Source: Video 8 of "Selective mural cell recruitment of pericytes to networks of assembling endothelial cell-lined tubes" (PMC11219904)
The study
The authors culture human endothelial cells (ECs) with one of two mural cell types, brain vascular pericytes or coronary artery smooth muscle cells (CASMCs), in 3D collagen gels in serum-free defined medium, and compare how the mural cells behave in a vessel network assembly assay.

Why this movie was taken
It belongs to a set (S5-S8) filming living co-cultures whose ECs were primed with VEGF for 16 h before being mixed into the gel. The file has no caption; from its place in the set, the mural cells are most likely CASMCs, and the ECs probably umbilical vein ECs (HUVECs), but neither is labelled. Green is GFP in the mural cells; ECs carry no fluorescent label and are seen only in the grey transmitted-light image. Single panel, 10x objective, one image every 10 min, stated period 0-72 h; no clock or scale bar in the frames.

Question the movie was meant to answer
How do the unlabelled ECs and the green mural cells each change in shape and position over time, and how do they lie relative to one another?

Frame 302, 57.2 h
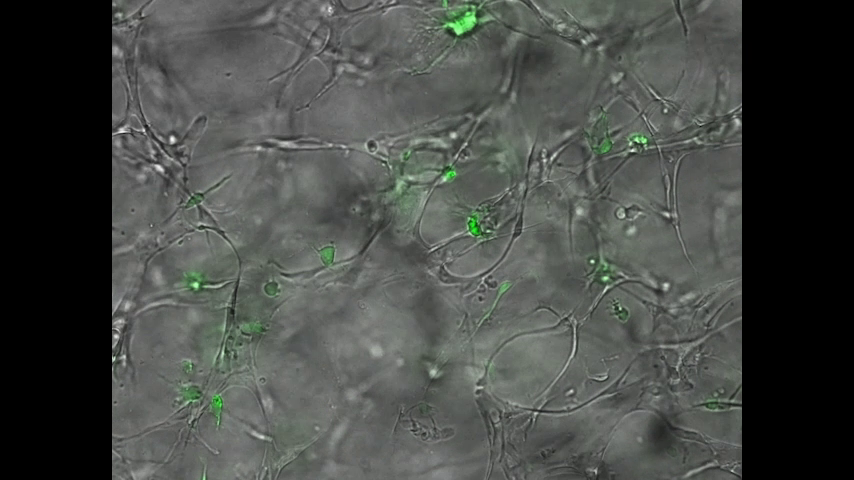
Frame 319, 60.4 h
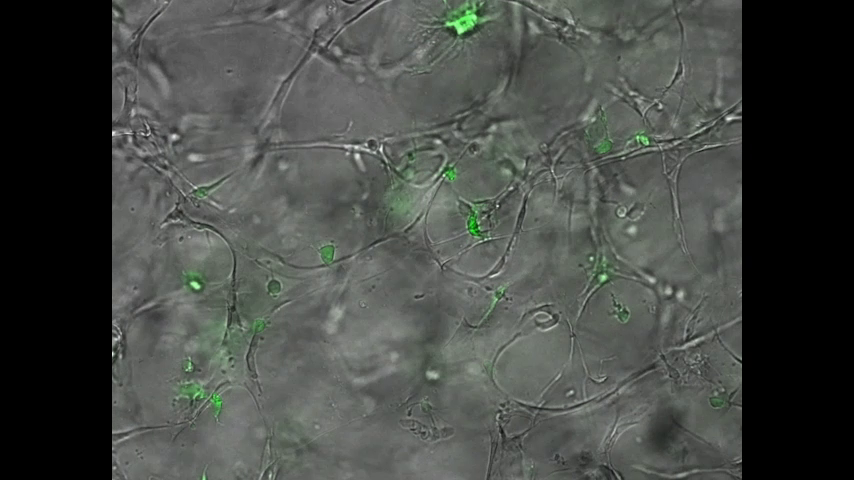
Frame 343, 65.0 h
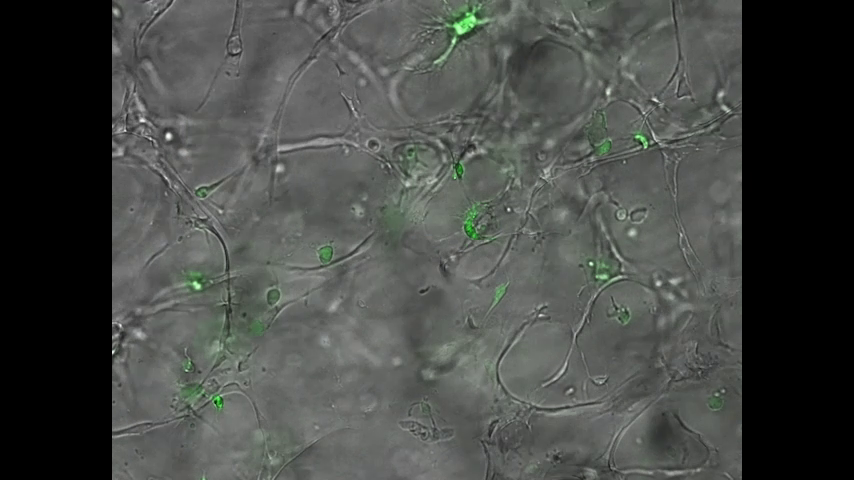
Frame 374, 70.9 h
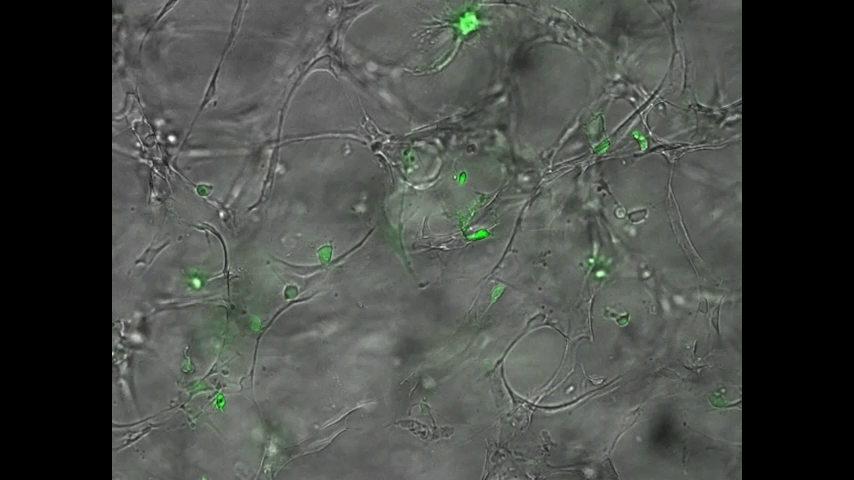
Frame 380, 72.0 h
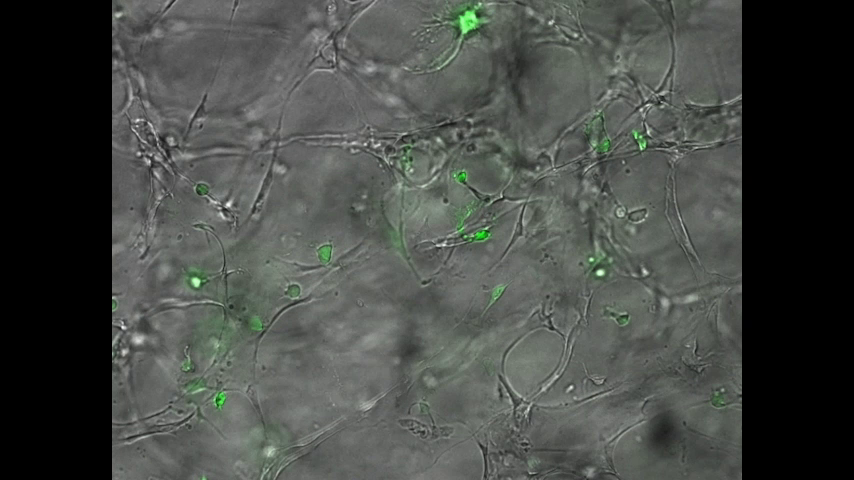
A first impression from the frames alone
ECs form a persistent rounded enclosure around GFP-positive granules. Seen: strands form an angular frame around faint GFP-positive material by about 55 h. The frame becomes a smooth oval by 57-64 h and an almost circular, thick-rimmed profile with GFP-positive granules inside at 70-72 h. Most other loops here open within hours, but this one persists and rounds up. Established: strands under line tension tend to be straight or angular, whereas rounding suits a closed surface or internal pressure. Inference: this could be an EC cyst or lumen that has enclosed a mural cell or its debris, or a vacuolated mural cell. That would reverse the usual arrangement, in which mural cells lie outside the tube. Overlap in depth is the main alternative.

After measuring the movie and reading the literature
A rounded cell loop overlapping a green cell
Late in the movie, blood-vessel cells form one small roundish loop that overlaps a nearly stationary green cell in the flat image, but the loop's edge is repeatedly rebuilt, rounded loops are common in the companion movies, and the depth information needed to show that the green cell is sealed inside does not exist.

Whether the green cell is sealed inside cannot be tested: there is no depth series, endothelial label or death reporter. This is one loop and one green cell.

The first reader saw endothelial strands round up into a lasting enclosure around green granules. Part of this is seen. Between frames 286 and 307 a crossed frame of strands becomes an oval, and at 364-374 the outline is rounded with a thick rim and has green granules in its left part. Drift does not create it.

The enclosure is less continuous than described. Its lower edge is curved at 338, straight at 353-357, broken at 359 and curved again at 365-372. At 372-374 the bright rim is two offset arcs, and one sector has no clean rim. This suits rearranging strands. Rounding was not quantified, because the contour tool hopped between edges and gave no trend.

The green cell lay on the upper-left strand at 284-300. It shifted 6-7 pixels inward as the oval formed, which counts against simple overlap by a moving rim. It then varied by only 1-2 pixels for about 12.5 hours. A faint green streak crosses the lower rim, but it may be another, out-of-focus cell. The sharpness comparison failed its control and says nothing about depth.

Rounded loops are common. By eye they appear in 5 of 5 companion movies opened, with green cells overlapping or touching one in 3 of 5. In the one loop followed closely, in Video 7, an open window becomes a thick ring as strands extend around its edge. Rounding alone therefore does not require a sealed, pressurised cyst. The cause here is untested.

In the source paper, these muscle cells barely recruit and tubes are wider in their presence. One Figure 4D panel, from the unprimed culture at 120 h, shows a round CD31-bordered window with green granules and a crescent inside. This is the nearest match; only the live time course is new. Passages read in related papers describe widening tubes and outer-surface mural cells, not mural cells inside lumens.

Y-shaped lines inside the oval at 335-345 could be endothelial borders on a closed surface, or thin processes.

A remodelling loop around, above or below the green cell is most likely (60%), then a wide tube with the cell outside (30%). True enclosure is about 5%. A z-stack with labelled endothelial membranes would settle it.

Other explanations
1. Wall of a wide EC tube or lumen in projection, GFP cell on its outer face: about 30%. For: thick rim, Y-lines, tubes reported wider with CASMCs. Against: rim breaks and offset arcs.
2. EC cyst or lumen enclosing a living mural cell or its debris: about 5%. For: granules remain within the outline, and the cell shifted inward at 302-308. Against: rebuilt rim; green streak across the lower rim, which is weak because it may be another cell.
3. Vacuolated mural cell: about 2%. Against: GFP confined to the left part and not tracing the rim.
4. Drift, focus or display artefact: about 3%. Against: stable registration, followed through many distinct frames. Focus remains untested because the sharpness measure failed.

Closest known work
Nearest: PMC11219904 (source; passages and Figures 4-6 opened). Same assay; Figure 4D shows an unrecruited GFP CASMC in a round CD31-bordered window. Left as new: only the live time course of one such loop, at 72 h with VEGF-primed ECs.
PMC9441561 (passages opened): tubes without pericytes widen and shorten; matrix-free tunnels; pericytes on the abluminal face. Differs: review of pericytes, no loop around a mural cell in passages read.
PMC11560913 (passages opened): EC-only tubes about 36 um wide. Differs: no enclosed mural cell in passages read.
PMC2688382 (passages opened): EC-vSMC networks with patent lumens and time-lapse. Differs: no luminal mural cell in passages read.
PMC7081232 (not opened; search abstract): vessel loops encircling interstitial tissue in lobular capillary haemangioma. Differs in tissue and method.

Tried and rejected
First crop centred on the wrong GFP cell. Automatic contour tracing for circularity jumped between edges. Sharpness ratio failed its control, blank background scoring highest. GFP tracking before 284 switched objects. The contrast that other loops open within hours was not upheld: a larger loop at lower centre-right persists through 302-374.

